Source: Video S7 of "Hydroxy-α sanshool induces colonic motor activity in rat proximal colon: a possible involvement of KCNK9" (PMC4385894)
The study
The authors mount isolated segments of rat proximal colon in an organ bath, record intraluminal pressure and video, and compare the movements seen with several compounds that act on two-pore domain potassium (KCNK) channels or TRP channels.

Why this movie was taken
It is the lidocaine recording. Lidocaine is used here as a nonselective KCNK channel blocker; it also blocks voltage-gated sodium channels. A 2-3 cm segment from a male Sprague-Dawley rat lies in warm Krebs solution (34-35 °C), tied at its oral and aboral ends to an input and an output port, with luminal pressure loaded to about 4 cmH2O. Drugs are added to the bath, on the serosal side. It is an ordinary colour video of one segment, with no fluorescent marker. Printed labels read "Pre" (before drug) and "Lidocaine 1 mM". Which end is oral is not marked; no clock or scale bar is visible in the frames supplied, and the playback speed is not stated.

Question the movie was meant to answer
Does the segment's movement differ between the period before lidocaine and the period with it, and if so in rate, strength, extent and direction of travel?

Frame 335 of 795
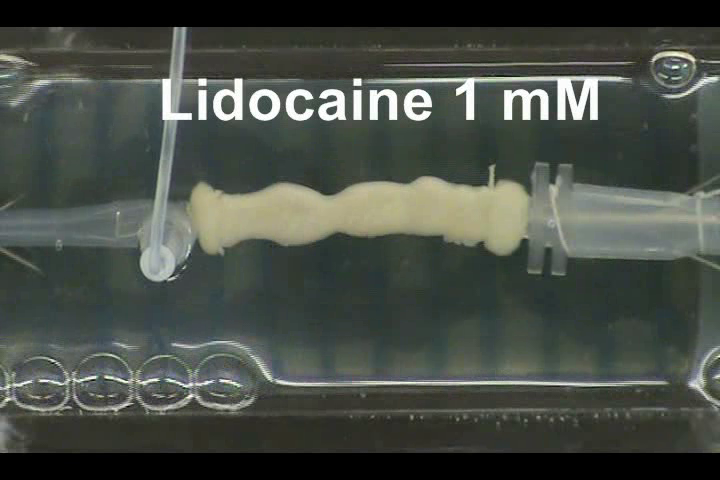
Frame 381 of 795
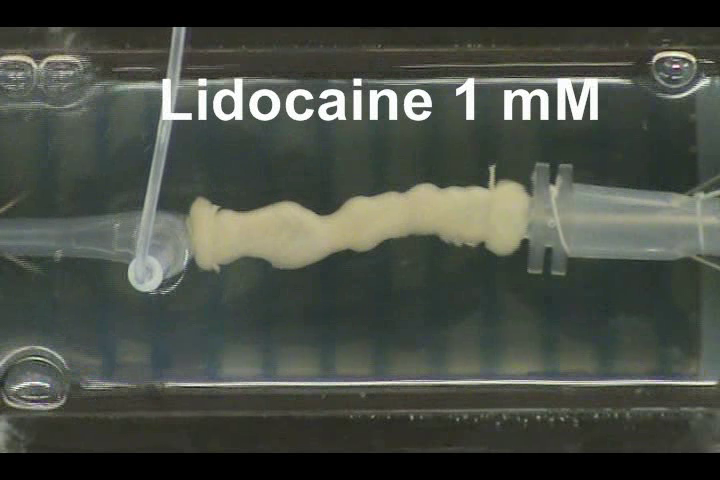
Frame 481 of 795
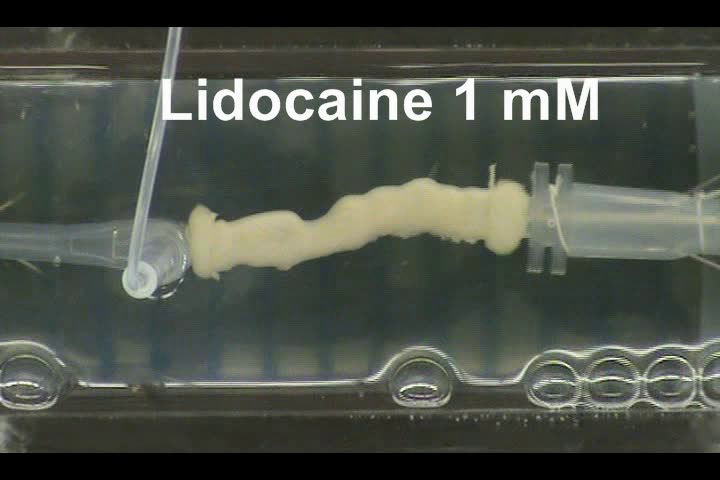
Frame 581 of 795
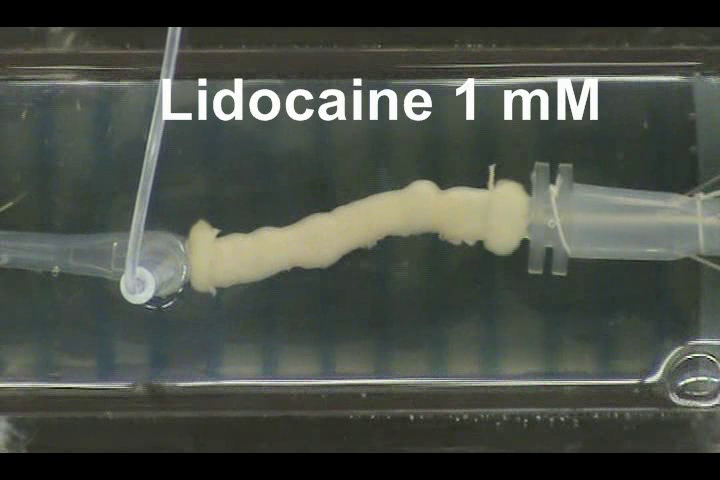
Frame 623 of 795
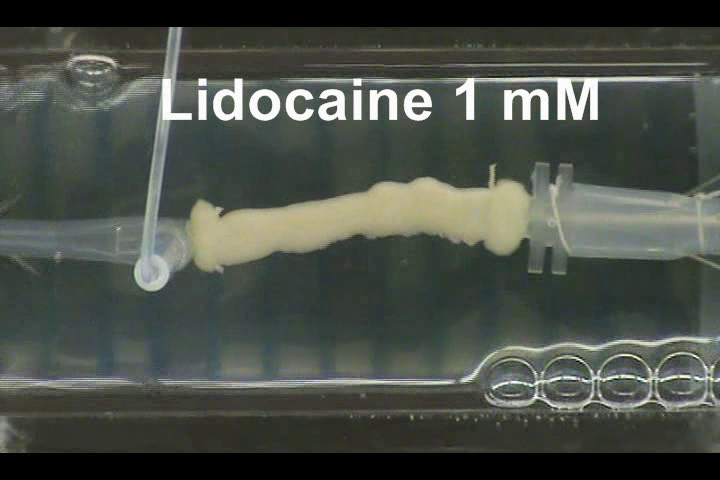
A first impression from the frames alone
Lidocaine-period rings stop at one fixed place even as their rate changes. In the frames, necks at 335-341, 381, 409, 454-481, 667, 695 and 772 all stand near two-fifths to just short of mid-segment, while the repeat shortens from about 40 to about 25 frames. The predrug wave crossed this place without stopping. It is general knowledge that when two wave trains collide in an excitable sheet, the meeting point should drift toward the slower source. The notes give the starting half about 24 frames and the far half about 28, yet no clear drift toward the far tie is seen until perhaps frame 795. I infer a fixed conduction border or local difference in excitability, bridged when the broad wave can form, and not only a chance meeting of two trains. The known ability of ripples to travel both ways does not explain a fixed stop.

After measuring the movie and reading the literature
Lidocaine gut rings meet head-on near mid-segment
In one rat colon segment in lidocaine, small squeezing rings from the two halves run toward each other and end where they meet; the meeting place moved during the first 5 tracked cycles and then stayed put for 11, and why it stayed put is not settled.

The claim was that lidocaine rings stop at one fixed place, marking a conduction border. One test came out in the claim's favour and I give it first: in the last 11 of 16 tracked cycles the stopping place stays within 152-161 px, and it does not follow the timing of the two halves (slope 0.04 +/- 0.07 px per frame, n=10). Simple far-end timing therefore does not explain the late stillness.

The rest speaks against a fixed border. I straightened the gut and mapped its diameter in each kept frame. The rings do not stop alone: rings from the far half run toward them and both end in a V. In the first 5 of 16 cycles the V sits farther along and moves 21 px back, in step with the local arrival difference (rho 1.00, n=5). In those 5 cycles the starting-side rings passed the later node by 7.5 to 28.5 px, and so did the predrug wave. Crest counts over frames 340-790 are 16 on most columns each side, with no clear rate step of the kind modelled at fixed low-coupling points in small intestine. In the shorter late window they are mostly 11 and 10, which may be a window edge or one lost cycle.

Why the node then stays put is open. In all 5 cycles from 675 on, when the starting side leads most, a focus near 177-193 px fires early and a second collision forms near 211 px; so near a source could hold the node. But a similar focus was seen in 4 of 5 early cycles, and in 5 of 11 late cycles none was found although the node stayed. Rings also slow near the node in most late cycles. A local difference in coupling or excitability remains possible as a helper. The outer lag swings by more than a cycle, so the halves are not locked. Pacemaker cells, coupling and tissue stretch were not measured.

No second lidocaine movie exists. Capsaicin gave collisions at 0.32-0.44 of length in 9 of 15 cycles, so collision is not special to lidocaine. The control movie shows only broad waves.

The source paper reports nonpropulsive ripples and maps them in Fig. 7B too compressed to show Vs. Rat colon ripples running both ways are known, as is wave collision. What is left is one segment in which a collision node drifts and then holds, cause unknown.

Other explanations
1. Hard fixed conduction border throughout (about 5%). For: late SD 2.6 px, n=11. Against: rings passed the place in 5 of 16 lidocaine cycles plus the predrug wave; an opposing ring meets them; crest counts match 16 to 16 on most columns over frames 340-790.

2. Local difference in coupling or excitability, possibly developing late, that pins the collision (about 40% as a contributor). For: late position independent of outer lag, n=10; starting-side rings slow near the node in most late cycles (about 3-4 to 1.5-2 px/frame; not in 520, 546, 601); capsaicin collisions also sit near 0.4 of length in another segment. Against: an inner focus was present in all 5 cycles with unmistakably positive outer lag; local lag varied only 1.5-11 frames late, so the local test is weak.

3. Bending or projection (about 3%). Against: straightened diameter, separate neck and bulge tracking and phase method agree; material stretch not excluded.

4. Fluid displaced in a closed tube making passive bulges (about 5% as sole cause). Against: necks and bulges propagate with continuous phase.

5. Chance meeting of fully independent trains (about 5%). For: lag wanders by more than a cycle; late crest counts 11 versus 10. Against: equal counts overall and a node SD of 2.6 px while rates change.

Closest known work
Nearest: PMC3618275 (opened in part), rat whole-colon video maps: ripples arise mostly in proximal colon, travel antegrade, retrograde or both ways and often change direction; rhythmic activity up to 6/min remains in 0.1 mM lidocaine. Same tissue and motor pattern. What is left here: cycle-by-cycle position of a collision node, 5 drifting then 11 pinned, in one segment.

PMC4740389 (opened in part): small intestine and oscillator model; waves spread in a V from plateau centres with boundaries set by decoupling. Similar geometry; those plateaus differ in frequency.

PMC7494877 (opened in part): frequency steps and dislocations at fixed points of low coupling in the model. Here overall crest counts match, so no clear step.

PMC5775268 (opened in part): review defining slow wave collision; rodent intestine examples with ectopic foci. Electrical, not video.

PMC5401895 (opened in part): rabbit colon ripples, limited distance; no collision in passages read.

PMC11903454 (opened in part): chick caecum, origins at both endpoints; different organ, no collision passage found.

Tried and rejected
- Hard border: rejected by crossing in 5 of 16 lidocaine cycles.
- Lag tracking as the full account: held in 5 early cycles, failed in 10 late ones. My first pooled R2 of 0.90 hid this.
- Strict phase locking: dropped; outer lag swings more than one cycle.
- 'New focus takes over': narrowed, because a similar focus was present in 4 of 5 early cycles.
- Counting cycle 301 as a crossing: dropped, its link jumps.
- Site against cycle period: rho 0.59, p 0.02, also dominated by early cycles.
- Other movies: S1 control now mapped, only broad waves from the starting side, some breaking mid-segment; S2 broad waves; S4 short drug period; S6 AITC mostly one-way ripples; S5 capsaicin collisions at 0.32-0.44 (9 of 15) and 0.63-0.67 (5 of 15), 4 of 15 with none.
- Literature searches for a fixed collision site in colon ripples found none.

